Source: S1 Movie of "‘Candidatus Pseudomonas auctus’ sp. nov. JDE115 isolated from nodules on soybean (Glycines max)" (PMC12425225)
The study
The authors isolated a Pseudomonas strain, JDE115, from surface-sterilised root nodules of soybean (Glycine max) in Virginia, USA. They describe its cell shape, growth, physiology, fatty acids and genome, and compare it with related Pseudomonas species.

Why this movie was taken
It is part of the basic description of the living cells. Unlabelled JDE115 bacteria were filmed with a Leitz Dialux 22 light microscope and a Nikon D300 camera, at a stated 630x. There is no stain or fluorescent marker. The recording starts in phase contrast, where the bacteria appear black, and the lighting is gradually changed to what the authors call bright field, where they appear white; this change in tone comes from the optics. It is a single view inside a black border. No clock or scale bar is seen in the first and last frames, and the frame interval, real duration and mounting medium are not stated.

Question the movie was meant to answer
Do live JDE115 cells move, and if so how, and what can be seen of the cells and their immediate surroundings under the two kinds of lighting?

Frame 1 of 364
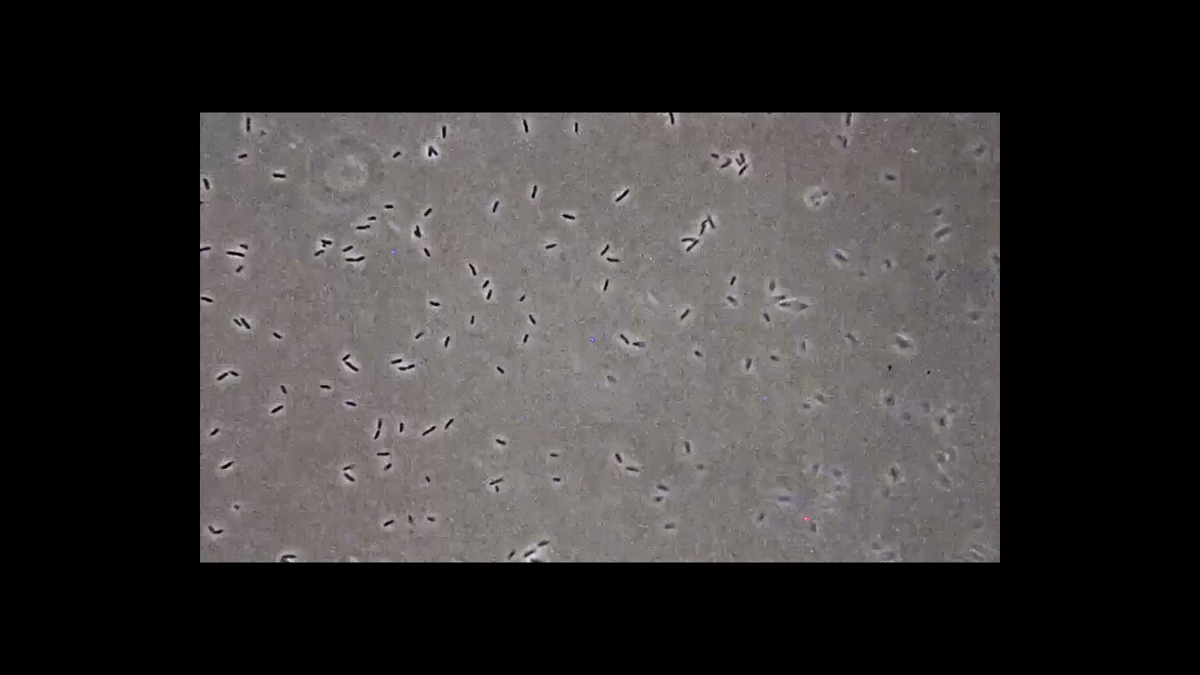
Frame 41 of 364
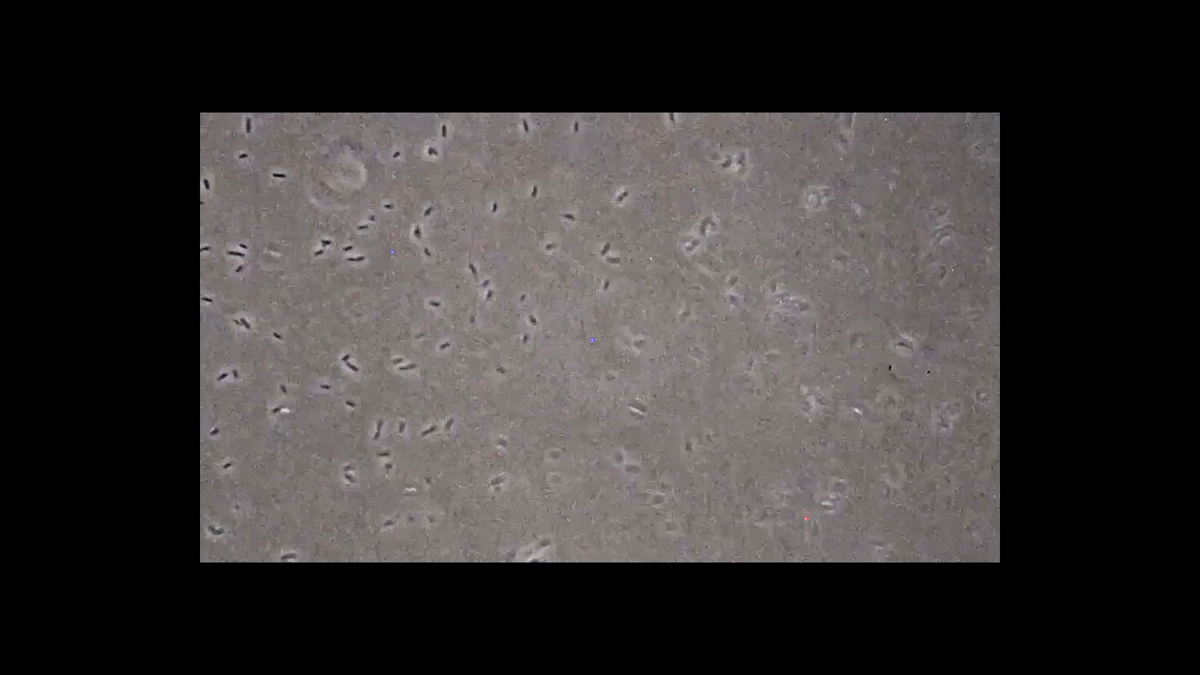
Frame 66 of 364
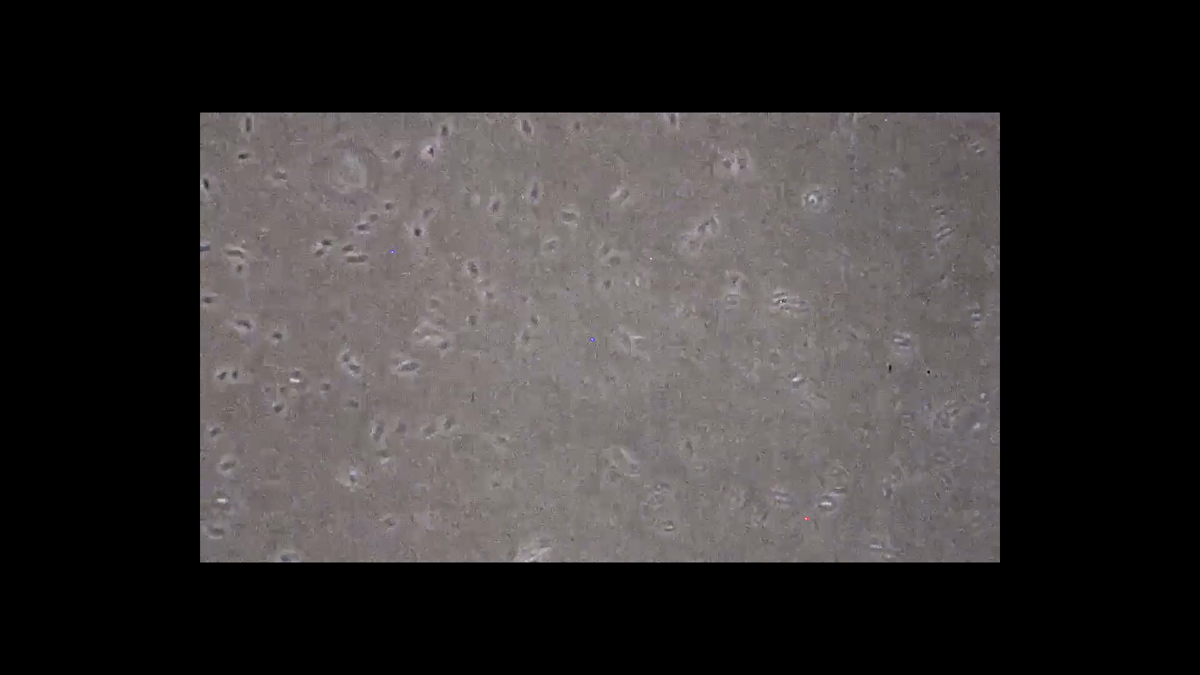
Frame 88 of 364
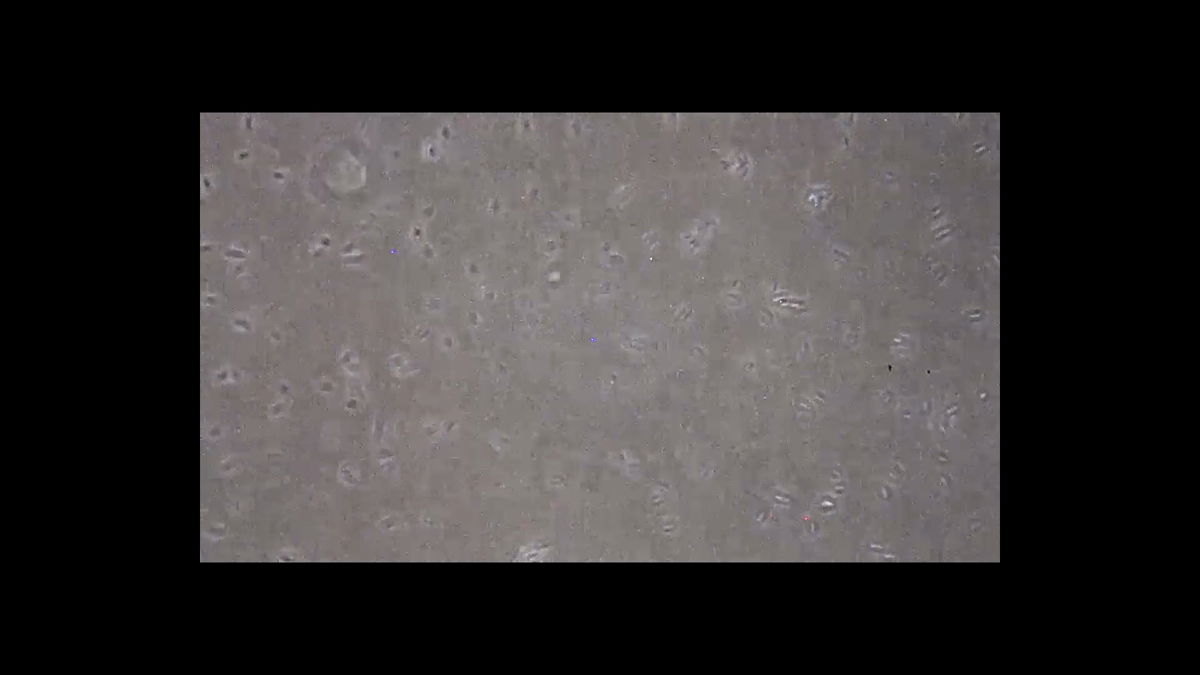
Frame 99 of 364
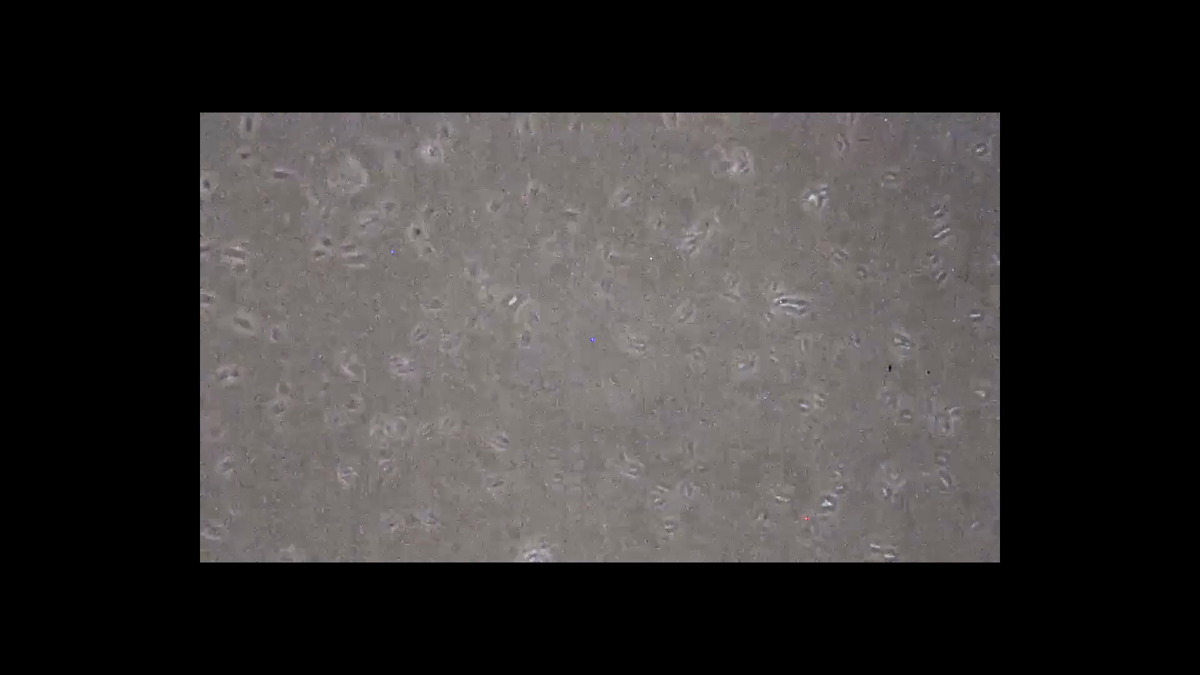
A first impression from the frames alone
One tethered rod may turn intermittently through almost the whole movie while its neighbours stay locked. Seen: a rod in about this place turns mostly counterclockwise early on (by frame 41). It lies at different angles near frames 115, 146, 177, 218 and 229, turns counterclockwise through more than a full turn over about 228-260, resumes at about 281-325, then pauses. Attached rods around it keep their angles. Known: a flagellum stuck to a surface can spin the body. Inference: one point-attached cell may alternate between motor-driven turning and pauses without committing to full-length adhesion. Earlier notes treated these episodes mostly separately.

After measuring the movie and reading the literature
One bacterium spins one way, then stops dead
One of 187 tracked bright objects in the movie, a surface-held bacterium, turned counterclockwise 4.3 times over frames 208-326 and probably about 9-12 times in all, then slowed and stopped at a fixed angle, as expected of a cell spun by its own stuck flagellum.

The movie was made to show that JDE115 is motile. Most cells lie still on the glass. The question was whether one rod turns on the spot through nearly the whole recording, with pauses. What cannot be tested comes first: the paper has one movie, no motor mutant and no clock, so this is one cell, and cause is inferred.

Where the rod is sharp (frames 208-326) the turning is clear: 1540 degrees counterclockwise, 96 steps forward and 4 back. Displacement grows with time as in driven motion, and an inflated random walk rarely goes so far (P=0.0006). The other 186 tracked objects move by a median of 5 degrees and at most 285. Reversing or mirroring the movie flips the answer, shuffling destroys it, and planted still and turning rods are read correctly.

In the middle the optics nearly erase the cell. A polarity-blind orientation measure gives 7.2 turns over frames 1-207 and 9.4-12.5 over 1-326, depending on smoothing, beyond all 452 controls. Single faint windows are weaker; in the worst case 21 of 452 controls match. My first total of 13 turns came from a filter that makes even controls appear to turn, and is withdrawn. The rod's centre shifts about 10 pixels near frame 150, so replacement by another cell remains possible.

"Intermittent" is only weakly right. There are brief holds, some perhaps from compression, a slow stretch near 126-150 and a 30-degree back-step near 296. The rate halves after about 283, and the rod locks at about 326, within 2.6 degrees SD to the end.

Its centre circles once per turn, so the pivot is off-centre, though the pivot itself moved by several pixels. With the strain's single polar flagellum, the best explanation is a cell stuck by that flagellum or near that pole, turned by its motor and finally pinned. Motor shutdown and a free flagellum turning a body stuck at one end are not excluded. Non-commitment to adhesion is not supported, but only 38 frames follow the stop.

The source paper says only "active motility". Spinning is well known in P. aeruginosa: spinning cells that stop and lie down (nearest), spontaneous tethering with frequent switching, and 10-13% spinners among attached cells. What is left as new is the strain and one documented stop. A timed recording of many spinners would show whether one-way turning is typical.

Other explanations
1. Brownian turning of a loosely held rod, 0.02. For: holds and one back-step. Against: ballistic displacement, inflated-diffusion P=0.0006, shuffled orders never above 610 deg.
2. Flow or stage motion, 0.02. Field shift at most 0.05 px at five frames tested, neighbours static; steady flow aligns a tethered rod rather than spinning it (established knowledge).
3. Optical, codec or tracker artefact, 0.02. Reversal, mirror, shuffle and planted-rod tests behave as they should; 0 of 452 controls match the rotation power. Compression may create some short holds. The planted rods were bright and clean, so they do not test the faint middle.
4. Different cells early and late, 0.2. For: centre shifts about 10 px near 149-165; rod unresolved through much of 43-110; individual faint windows are matched by up to 21 of 452 controls; a bright object crosses at 31-33. Against: same sense throughout, and the 1-207 total exceeds all 452 controls.
5. Stop by motor shutdown or load stall rather than pinning, 0.35. Residual SD of 2.6 deg favours pinning, but no idle tethered cell was available for comparison.
6. Body attached near one end and turned by a free flagellum, 0.1-0.15; not excluded, as the pivot lies within the body outline.

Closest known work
NEAREST: PMC6855561 (opened, passages): antibody-tethered P. aeruginosa, one polar flagellum; most spinning cells stop and attach along the long axis in the next 5-15 min. Same: spin then stop. Differs: species, antibody, populations over minutes, genetics.
PMC4817248 (opened, passages): P. aeruginosa flagella stick to glass spontaneously; CCW 1.36 +/- 1.53 s, CW 1.17 +/- 1.22 s. Same: antibody-free tethering. Differs: frequent switching; here no sustained reversal seen in the 4.3 well-resolved turns.
PMC6759568 (opened, passages): flagellum-driven spinning in 10-13% of attached P. aeruginosa, none in motABCD. Same: minority spinner. Differs: species and motor controls.
PMC9765564 (not opened; abstract): P. putida stators in swimming.
LEFT AS NEW: only the species or strain, and one cell's spin, slowing and stop. No tethered-rotation report for JDE115 or close relatives was found, by title and abstract search only.

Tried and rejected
Withdrawn: the 13-turn total and window rates from a one-sided filter, which makes any signal appear to turn. Rejected: random walk, drift, tracker bias. Not used: single-rod fit for 111-207, unstable positions. Failed and redone: first orientation measure, undefined values (redone in 15 and 30). Alias check: a true step near -162 deg would flip the centre across the pivot every frame; measured centre steps are median 1.0 px, 95th percentile 2.8 px. That is clearest late, when the radius is largest. Other rotors: 2287 control and grid patches gave at most 4.1 turns over 1-326 with the same measure (target 11.0), and those extremes have little rotation power; no second rotor was established. Times in seconds are not given.

